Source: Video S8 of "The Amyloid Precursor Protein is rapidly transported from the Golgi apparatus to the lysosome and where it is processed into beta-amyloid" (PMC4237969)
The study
The authors tag APP on its cytoplasmic tail with photoactivatable GFP (paGFP), switch it on with a laser in the Golgi of single living cells, and follow the green signal by confocal microscopy. γ-Secretase cleavage would free the tail and its paGFP into the cytoplasm.

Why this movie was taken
It tests a drug on APP carrying the Swedish mutation, which increases β-cleavage. One SN56 cell (a cholinergic cell line) expresses a short APP construct, βAPPsw-paGFP (green once photoactivated), GalT-CFP (blue, Golgi) and LAMP1-mRFP (red, lysosomes). It was pretreated overnight with 0.5 µM L685,458, a γ-secretase inhibitor (on-screen label: 'γ-secretase inhibitor X treated'). Circles mark the photoactivation sites on the Golgi. For about 15 min, 405 nm irradiation alternates with imaging; then the cell is imaged about every 30 s without irradiation. On-screen text gives the phase. The printed clock ends at about 1 h 2 min. Single merged panel; scale bar 5 µm.

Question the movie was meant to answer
With γ-secretase inhibited, where does the green signal appear over time, and how does its brightness and distribution change?

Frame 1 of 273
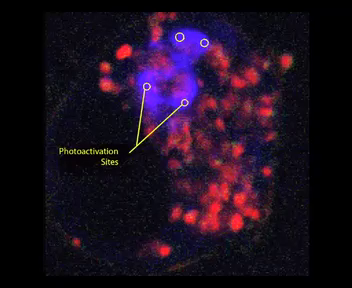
This SN56 cell is about to show where APP goes after it leaves the Golgi. APP is made in the ER, matures in the Golgi and is carried to the cell surface, to endosomes or to lysosomes. β-Secretase trims its lumenal side, leaving a membrane-bound stub that γ-secretase cuts within the membrane, yielding Aβ and freeing the cytoplasmic tail. The Swedish mutation supplies more of that stub, while L685,458 should block the final cut. Because paGFP sits on the tail, it should therefore stay on membranes, marking wherever uncleaved βAPPsw travels; loss of signal into the cytoplasm would point to remaining cleavage.

At this moment the tagged APP is essentially dark, with no distinct paGFP signal in the Golgi, so what appears later can be attributed largely to protein switched on there. GalT-CFP outlines a compact Golgi, a ring joined to a second lobe, and the four activation sites lie on it. LAMP1-mRFP marks dozens of lysosomes, many gathered on one side of a large organelle-free area that is probably the nucleus. A few lysosomes have a slightly mixed hue, perhaps autofluorescence or a trace of already active paGFP, a baseline to remember. Some LAMP1 lies within the Golgi ring, so overlap there will not by itself prove delivery.

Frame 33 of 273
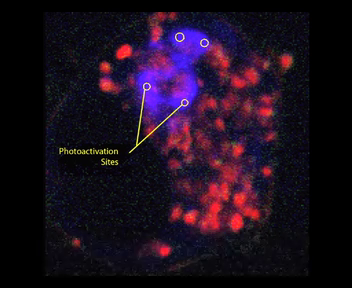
The cell is still in its pre-activation state: βAPPsw-paGFP remains dark in the Golgi, with no new signal at the four activation sites, on lysosomes or in the cytoplasm. Every LAMP1 lysosome keeps exactly its position and shape, and GalT-CFP outlines the same ring and lobe. Living lysosomes normally jiggle or travel along microtubules within seconds, so this perfect stillness almost certainly means one starting image held under the title, not arrested transport or an effect of the inhibitor.

The interval therefore cannot show whether dark APP is moving through the Golgi or whether γ-secretase is blocked. The slightly mixed hue on a few lysosomes is also unchanged, but in a held image that is no independent evidence of a stable baseline.

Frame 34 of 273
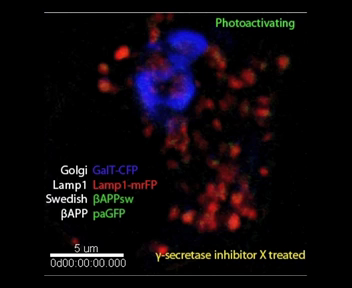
The cell is now at time zero of the photoactivation phase, but βAPPsw-paGFP is still dark: the GalT-CFP ring and lobe show no paGFP signal. The LAMP1 lysosomes hold the same arrangement as in the title still, so this is probably the same moment, before irradiation has had any visible effect.

From other work, 405 nm light chemically alters the paGFP chromophore so that it fluoresces under blue excitation. Because APP keeps flowing through the Golgi, alternating irradiation over 15 min should tag successive cohorts, while earlier ones may already be leaving.

Several lysosomes still look slightly mixed in hue, so only a gain above this level would suggest delivery of activated βAPPsw. The cytoplasm and presumed nucleus look darker only because the display has changed; this is not loss of APP, and the darker rendering could hide a faint, diffuse pool of freed tails.

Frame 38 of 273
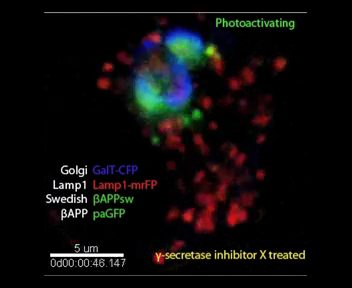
The 405 nm pulses have switched on βAPPsw-paGFP in the Golgi, and some of it now sits in small compartments just outside. By 23 s paGFP fills part of the GalT-CFP ring and the second lobe, and it brightens by 46 s. The far side of the ring stays mostly GalT-only, so activated APP has not evenly mixed through the Golgi. Along the lower ring paGFP extends past GalT, perhaps into trans-Golgi network membranes.

A faint paGFP patch below the ring at 23 s gives way to two compact puncta at 46 s, with a third further out. They lack clear LAMP1, so they are probably transport carriers or endosomes. Beside the lobe, one spot combining paGFP and LAMP1 appears by 23 s and brightens. This could be very fast lysosomal delivery, but stray 405 nm light activating APP already there is equally possible. LAMP1 lysosomes now shift position, so organelle traffic is active. No diffuse cytoplasmic paGFP is evident, as expected if the tail remains membrane-bound, though it is early.

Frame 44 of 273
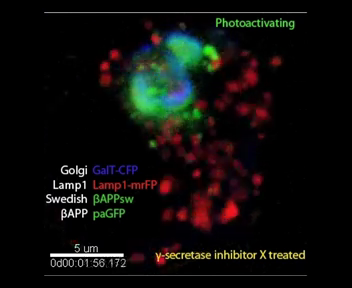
Each pulse is adding activated βAPPsw-paGFP to the Golgi faster than the cell clears it, and the tagged protein is spreading through the Golgi membranes. Between 46 s and 1 min 56 s, paGFP brightens along the lower ring, appears inside it and reaches further into the part that was GalT-only. GalT-CFP looks weaker, possibly from 405 nm bleaching, which would exaggerate this mixing.

The compartment beside the lobe gains the most, growing from one spot into a short chain of bright paGFP bodies touching LAMP1. Its steady growth fits continued delivery from the nearby Golgi, although repeated stray activation could also build it up. Below the ring, the puncta change shape within a dim paGFP haze, probably unresolved carriers or out-of-focus Golgi. The outlying punctum persists, its mixed hue too variable to prove LAMP1 overlap.

Most distant lysosomes remain LAMP1-only while shifting position, so delivery is still local. No cell-wide paGFP pool has appeared, consistent with tails remaining on membranes.

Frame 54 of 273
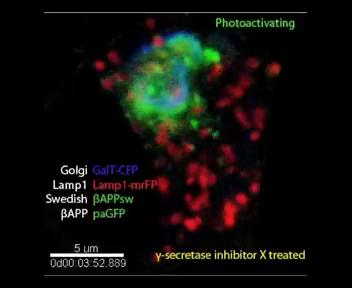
Activated βAPPsw-paGFP is now leaving the Golgi in discrete carriers while the pulses keep refilling a Golgi pool that has begun to level off. Below the ring, the paGFP compartment stretches into a short chain by about 2 min 43 s. It then shrinks to a compact punctum, and by 3 min 53 s a second one lies further out. This sequence suggests a tubule or carrier cluster breaking up, although separate vesicles moving through the focal plane would look similar. Fainter puncta appear only briefly among the distant lysosomes, and the earlier outlying punctum fades from view.

The paGFP haze around the Golgi widens and blends with LAMP1 at its lower edge, where delivery may be starting. Crowding prevents proof, and paGFP and LAMP1 both jump in the single image at 2 min 43 s, so a small focus change may explain part of the widening. The chain beside the lobe has condensed into one bright paGFP body lying next to, rather than clearly within, a LAMP1 lysosome. This weakens the early lysosomal-delivery reading and makes an endosome or trans-Golgi compartment equally plausible. Distant lysosomes keep moving and regrouping but remain essentially LAMP1-only, and only a trace of paGFP lies between them.

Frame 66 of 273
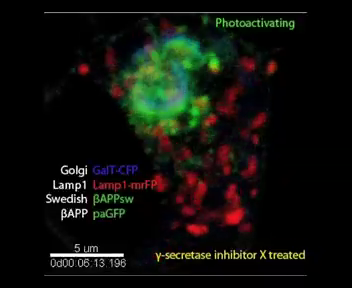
ΒAPPsw-paGFP is building up in compartments around the Golgi and may be starting to enter nearby lysosomes. Beside the lower ring, a mixed paGFP/LAMP1 spot brightens from about 4 min 17 s. By 6 min 13 s it is a LAMP1-containing body next to a cluster of bright, mostly paGFP-only puncta. The simplest reading is that Golgi-derived carriers or endosomes gather there and pass cargo to lysosomes, although close packing could produce the same overlap. Beside the lobe, the bright body now overlaps its LAMP1 neighbour, but only clearly at the last time point, so fusion or docking remains a guess.

Small paGFP puncta keep appearing farther out and rarely stay put, as expected of moving carriers. A very faint paGFP haze also starts to fill the cytoplasm between lysosomes, reaching about 7% of Golgi brightness near the Golgi and less farther away. It could be unresolved carriers, ER or a trickle of freed tail. The dark nucleus cannot decide this: in the untreated Swedish cell filmed for the same study, paGFP fills the cytoplasm yet spares the nucleus. That cell's cytoplasm near the Golgi reaches about 40% of Golgi brightness by this time, so release here looks strongly limited, though the two are different cells.

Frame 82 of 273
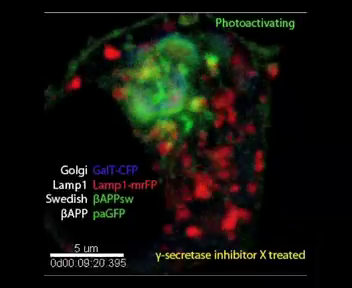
Activated βAPPsw-paGFP now appears to be reaching the cell surface as well as compartments near the Golgi. Broken paGFP patches along the upper cell margin at about 7 min become a thin, nearly continuous rim by 9 min 20 s, roughly doubling in brightness, with a fainter line down one side. Golgi-derived carriers fusing with the plasma membrane would produce this, and a blocked γ-secretase would let the tail stay there. The rim brightens gradually while Golgi paGFP stays level, so delivery explains it better than a single focus shift.

The LAMP1-containing body beside the lower ring persists and gains a little paGFP, and paGFP strengthens among the LAMP1 bodies just below the ring, compatible with local lysosomal delivery. The extra mixing at 9 min 20 s is weak evidence, because LAMP1 alone brightens by nearly a third across the cell in that image. Most distant lysosomes remain largely LAMP1-only. Golgi paGFP has stopped rising, so export and bleaching now roughly offset activation. The faint cytoplasmic haze has grown to about a tenth of Golgi brightness and reaches the distant lysosome field, spreading outward from the Golgi; it may be small carriers, ER or some residual freed tail.

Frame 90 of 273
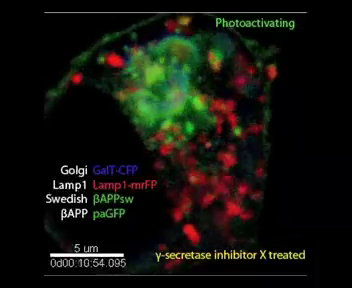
ΒAPPsw-paGFP is now moving beyond the Golgi's immediate surroundings and makes contact with more distant lysosomes. At 10 min 07 s a bright paGFP punctum appears beside a LAMP1 chain on the side away from the presumed nucleus. It is still there and looks more mixed at 10 min 54 s, as if a carrier or endosome had docked and begun to share cargo, though overlap alone cannot prove fusion and less than a minute is too short to call the contact stable. From 10 min 30 s, small mixed spots also dot the distant lysosomes. Their positions change, and most lysosomes remain LAMP1-only, so delivery there is at most just starting.

The body beside the lower ring becomes mostly paGFP, through either further APP arrival or separation from its LAMP1 partner. The peripheral rim is present at every time point and keeps brightening, by nearly half on the nuclear side and about a tenth elsewhere, making surface delivery more credible. Golgi paGFP becomes patchier and blends with surrounding puncta. The cytoplasmic haze holds near a tenth of Golgi brightness, so if it contains freed tail the amount is small.

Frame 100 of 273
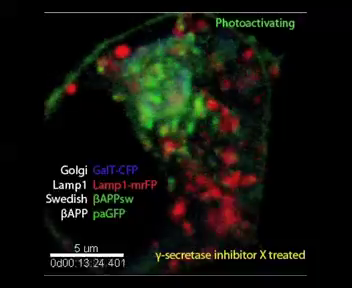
Contact between activated βAPPsw-paGFP and lysosomes is proving brief away from the Golgi and more sustained close to it. The bright punctum beside the distant LAMP1 chain stays until 11 min 18 s but is gone by 11 min 41 s: the carrier probably moved on or left focus, though transfer followed by degradation is possible. A mixed spot among the distant lysosomes also fades by about 12 min 15 s, and most there remain LAMP1-only. The bright body beside the second Golgi lobe, present since the first pulses, loses most of its paGFP after 11 min 18 s and leaves a dim mixed body, through defocus, dispersal or degradation.

Just below the Golgi, mixed paGFP/LAMP1 bodies persist while changing shape, and another mixed cluster forms near the nuclear side by 12 min 15 s. This favours exchange in the crowded perinuclear region, without proving fusion.

Golgi paGFP breaks into brighter patches and falls by about a tenth although pulses continue. Images become 34 s apart instead of 23 s after 11 min 41 s, so if pulses thin out too, replenishment would slow. The surface rim becomes smoother and stronger, most on the nuclear side. The cytoplasmic haze is now 10–18% of Golgi brightness.

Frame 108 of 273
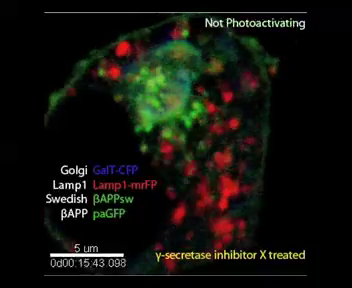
The cell has now entered the chase. With the 405 nm pulses ended by 15 min 08 s, little new βAPPsw-paGFP should be switched on, so later losses should reflect export, degradation, cleavage or bleaching. Golgi paGFP shows no abrupt drop by 15 min 43 s, only the slow decline already under way, so the activated pool is not rapidly released. It becomes more beaded inside the ring and along its lower edge, where strands and elongated bodies give way to compact puncta, probably carriers or endosomes forming or gathering there.

Below the Golgi, the mixed body becomes mainly LAMP1 while a paGFP-rich body stays beside it. I earlier took this as sustained exchange; docking or close packing is now at least as likely. A mixed body on the Golgi's other side becomes clearer, a better candidate for delivery, but most distant lysosomes keep moving and remain LAMP1-only. The surface rim persists, patchier and a little dimmer. A faint paGFP haze now fills the cytoplasm at about 15–20% of Golgi brightness. The untreated Swedish cell of the same study reaches about 40–65% at this stage, also with a dark nucleus, so most tail here appears to stay on membranes, with some residual release possible.

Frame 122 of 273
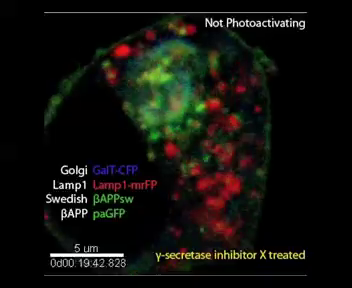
With no new βAPPsw being switched on, the activated pool is fading slowly, while some carriers still meet lysosomes. Golgi paGFP falls gradually, by about a tenth between 15 min 43 s and 19 min 43 s, most visibly in the puncta along the lower edge. The remaining signal is concentrated in a patch with mixed hue inside the ring. Total paGFP falls by about the same fraction, so the Golgi keeps its share of the cell's signal; bleaching or degradation would do this, and net export is not shown. LAMP1 also dims somewhat in the distant lysosomes by 19 min 43 s, perhaps from focus.

Carriers remain active: a mixed spot appears within the large distant LAMP1 cluster by 18 min and remains at 19 min 08 s, while a small paGFP punctum and a paGFP/LAMP1 pair lie nearer the Golgi at the end. These suggest carriers meeting lysosomes, though fusion is unproven and most lysosomes remain largely LAMP1-only.

The surface rim persists but fades along the upper margin and the nuclear side, perhaps through endocytosis or bleaching. The cytoplasmic haze no longer grows, so the Golgi loss is not matched by an accumulating soluble tail pool.

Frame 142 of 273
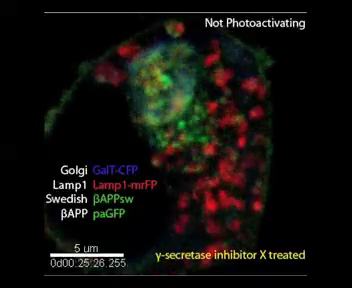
Activated βAPPsw-paGFP keeps dimming in the Golgi while a cloud of small paGFP compartments beneath it becomes more finely divided and extends outward. The cloud brightens slightly as the rest of the cell fades, so some export into carriers or endosomes that linger nearby probably continues. The Golgi's own decline only keeps pace with the whole cell's loss of about a tenth. Distant LAMP1 stays about as bright as before, so focus alone cannot explain this; paGFP bleaching could, because in a Swedish cell of the same study treated with nocodazole and cytochalasin, which should block transport, Golgi paGFP also faded after the pulses.

Lysosomal delivery looks selective. A paGFP spot borders a LAMP1 body just beyond the cloud at about 22 min 34 s and 23 min 08 s, then its detached part vanishes. The mixed body between Golgi and upper margin resembles a LAMP1 ring at 21–23 min, then becomes paired paGFP-rich and LAMP1-rich parts, suggesting docking or partial fusion. Most lysosomes shift between elongated and round profiles but stay LAMP1-only, so either little APP arrives or it is degraded quickly.

The surface rim thins but persists. The cytoplasmic haze is steady or slightly lower, with no build-up of freed tail.

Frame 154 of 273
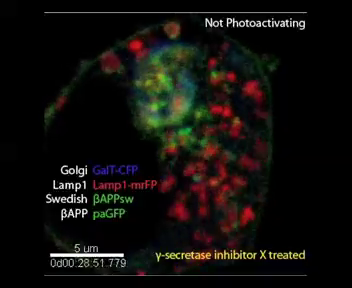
The compartments beneath the Golgi are drawing together, and activated βAPPsw-paGFP is becoming more convincingly associated with a minority of lysosomes. The finely divided cloud contracts from about 27 min, leaving a short, bright paGFP cluster and a few mixed patches close to the ring. Carriers may be merging or clustering while others move on. Signal there falls only by about a tenth, much as in the Golgi and the cell as a whole, so bleaching or degradation could account for the loss without selective emptying.

The paired body at the upper margin changes by 27 min 08 s into a rounder profile with paGFP and LAMP1 intermingled, and stays that way. This strengthens the case for fusion over docking, although rotation of two stacked organelles could look similar. A paGFP spot also joins a LAMP1 body beside the Golgi from 27 min 42 s, and a mixed spot persists in the distant lysosome field. However, the mixed body at the cloud's nuclear edge is lost, and most lysosomes remain LAMP1-only.

The surface rim holds at about the same brightness, so APP leaving and reaching the surface may be nearly balanced. The cytoplasmic haze does not rise, so lost membrane signal is not accumulating there as soluble tail.

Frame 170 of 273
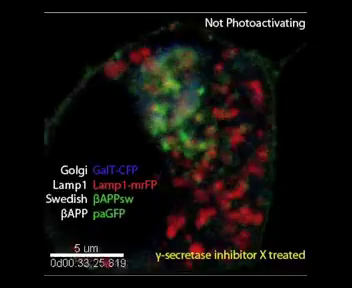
The compartments beneath the Golgi hold on to activated βAPPsw-paGFP. The contracted cloud shows compact, bright puncta by 31 min and remains an irregular chain at 33 min 26 s, so carriers may be clustering there, perhaps resupplied from the Golgi, which still contains clear paGFP.

Farther out, a small paGFP punctum stays beside the same LAMP1 cluster until at least 32 min 17 s while the lysosomes rearrange, suggesting docking, but it never clearly spreads through them. A LAMP1 body near the presumed nucleus elongates and separates into two touching bodies without gaining paGFP. The mixed body at the upper margin fades and almost disappears; uptake of the tail into acidic lumenal vesicles could do this, but the late change in cell outline makes a focus shift equally likely, weakening the fusion case.

The surface rim persists, clearer in places than before, arguing against steady loss. The cytoplasmic haze stays faint and does not grow, and the presumed nucleus stays dark; only the haze is informative, because the untreated Swedish cell also spares its nucleus. It gives no sign of a growing freed-tail pool.

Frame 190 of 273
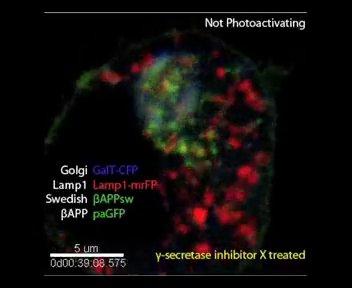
The cell still holds activated βAPPsw-paGFP on membranes more than 20 min after the pulses ended, in a Golgi pool that dims only modestly and in a persistent compartment beneath it. There, puncta regroup into a compact chain and take on a more mixed paGFP/LAMP1 hue by 39 min, probably endosomes maturing or meeting lysosomes, though crowding could give the same overlap. The mixed strand reaching from this chain toward the distant lysosomes has largely gone by then, through movement, loss of focus or degradation.

Farther out, an elongated LAMP1 body becomes a round, bright one with a short tail that later shortens. It gains no paGFP, so lysosomes are remodelling without visible APP uptake. A mixed body at the upper margin is clear again at 35 min, then fades; if it is the same one, its earlier loss was more likely defocus than degradation.

The surface rim broadens into a paGFP patch beside the nuclear-side lysosomes, perhaps a membrane ruffle. The cytoplasmic haze between lysosomes stays faint and slightly weaker than before, so no freed-tail pool is building up.

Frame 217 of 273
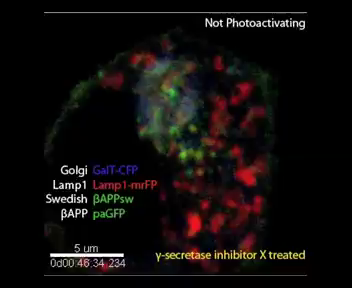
The Golgi is slowly losing activated βAPPsw-paGFP, and its clearest remaining signal lies in a few compact spots. By 46 min 34 s GalT dominates much of the ring, while a bright paGFP spot inside it persists. The loss, about a seventh since 39 min, matches the fall across the whole cell, so bleaching or degradation explains it at least as well as export.

Beneath the Golgi, the chain loosens around 41–44 min, then the cell regains two bright neighbouring paGFP puncta. Their mixed neighbour fades after 40 min without becoming a stable LAMP1-positive body, so my suggestion that this chain was maturing toward lysosomes is weakened; a long-lived endosomal or trans-Golgi compartment fits better.

Small mixed spots among lysosomes beside the Golgi at 41–43 min mostly disappear, suggesting brief contacts. A large distant lysosome alternates between elongated and rounder profiles without gaining paGFP. The surface rim persists, its nuclear-side patch spreading along the margin. The cytoplasmic haze declines slightly with everything else, so Golgi loss still produces no growing freed-tail pool.

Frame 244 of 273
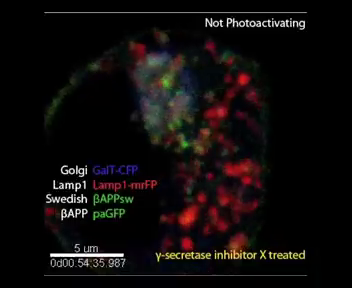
ΒAPPsw-paGFP stays on membranes 40 min after activation, with little sign that it enters distant lysosomes. Beneath the Golgi, the two bright puncta give way to one compact paGFP punctum beside a mixed paGFP/LAMP1 body. The pair lasts from about 50 min to 54 min 36 s, partly reviving the idea of exchange with lysosomes there, though the two remain distinguishable, so docking is as likely as fusion.

Small paGFP bodies also turn up farther out: one beside LAMP1 near the upper margin from about 50 min, dimmer at the end, and one approaching the large distant lysosome by 52 min 52 s, probably carriers or endosomes. That lysosome looks slightly more mixed in hue by 54 min 36 s, but its paGFP signal has barely risen while its LAMP1 has dimmed by about a tenth, and the mixture is no greater than before activation. APP uptake is therefore not shown.

The bright spot within the Golgi persists, and Golgi paGFP overall has nearly levelled off. The surface rim is patchy, weak along the flank but held on the nuclear side. The cytoplasmic haze keeps fading, with no freed-tail pool building up.

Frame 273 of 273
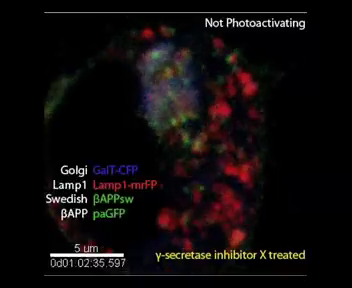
The cell ends the chase with activated βAPPsw-paGFP still on membranes, while lysosomal uptake remains limited. Beneath the Golgi, the paGFP punctum and mixed paGFP/LAMP1 body stay side by side to 1 h 2 min without merging, favouring lasting contact over full fusion. Similar pairing occurs near the upper margin, where the paGFP spot brightens again around 57 min before dimming, and beside a small distant LAMP1 body.

The large distant lysosome stretches into a chain, then ends as a round, LAMP1-dominated body with a small mixed one nearby, with no lasting APP uptake.

The bright spot within the Golgi weakens from about 57 min, through export, movement or bleaching, but Golgi paGFP remains and still makes up about two-fifths of the cell's signal, as it did when the pulses ended. The surface rim thins along the top and flank yet keeps a broad nuclear-side patch. The cytoplasmic haze has fallen to less than half its peak, in step with total paGFP. The untreated Swedish cell of the same study instead ends with much brighter cytoplasm, about half of Golgi brightness, and a dark nucleus too. This fits strongly reduced tail release here, although one cell of each kind and possible residual cleavage limit the claim.

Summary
APP moves from the Golgi to the surface, endosomes and lysosomes. With γ-secretase inhibited, its paGFP-tagged tail should stay on membranes. The Golgi is dark to paGFP at time zero. From 23 s, 405 nm pulses switch on βAPPsw-paGFP there, filling the Golgi unevenly before it spreads over the next minutes and levels off by about 3 min. Puncta, probably carriers or endosomes, lie just outside within a minute and extend outward by about 4 min. Mixed paGFP/LAMP1 bodies appear near the Golgi from 4–6 min, and a surface rim from about 7 min that brightens gradually to 13 min. A faint cytoplasmic haze also spreads outward from the Golgi and peaks at 15–20 min. Golgi paGFP declines from about 10–11 min, before the pulses end at 15 min, and settles near a third of its peak after 46 min, while puncta beneath the Golgi regroup and persist. The whole cell dims in parallel. By 1 h 2 min weak paGFP remains in the Golgi, beside some lysosomes and on parts of the surface. Most distant lysosomes keep moving and remodelling but stay LAMP1-dominated.

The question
ΒAPPsw-paGFP appears first in the Golgi (frames 38–54), then in nearby compartments, a minority of LAMP1 bodies and the cell margin (frames 66–100). It is brightest during activation, remains clear at 33 min (frame 170) and is much dimmer by the end (frame 273). The Golgi keeps about 40–45% of the cell's paGFP through the chase, so the fading is not a visible transfer elsewhere. Bleaching probably contributes: Golgi paGFP also fades in a nocodazole- and cytochalasin-treated Swedish cell of the same study. The cytoplasmic haze reaches only 15–20% of Golgi brightness as the pulses end, against about 40–65% in the study's untreated Swedish cell, which fits strongly reduced tail release. The haze could be small carriers, ER or residual cleavage. The dark nucleus is uninformative, because the untreated nucleus is dark too. Lysosomal delivery is plausible near the Golgi but unproven, because overlap cannot distinguish fusion from close packing. With one cell per condition, the drug's effect is supported rather than established.

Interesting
First, paired paGFP and paGFP/LAMP1 bodies persist beneath the Golgi, side by side from about 50 min to the end. They could be a long-lived endosomal or trans-Golgi compartment contacting lysosomes. Persistence there is fairly certain; identity and continuity are not. Rab5, Rab7 and TGN46 markers with fast 3D imaging would test this.

Second, paGFP overlaps LAMP1 more near the Golgi than farther out, where lysosomes barely exceed their pre-activation hue. Nearby lysosomes may receive cargo preferentially, or distant ones may degrade or quench it faster. Confidence is moderate because crowding inflates overlap. Lysosomal protease inhibition or neutralisation, with a pH-resistant tag, would separate these explanations.

Third, the surface rim becomes patchy and ends with a broad patch on the nuclear side while the flank fades. This could be a ruffle or uneven delivery or endocytosis of APP. The patch is clear, its cause uncertain. A membrane dye would test for folding; surface-antibody uptake and dynamin inhibition would test endocytosis.

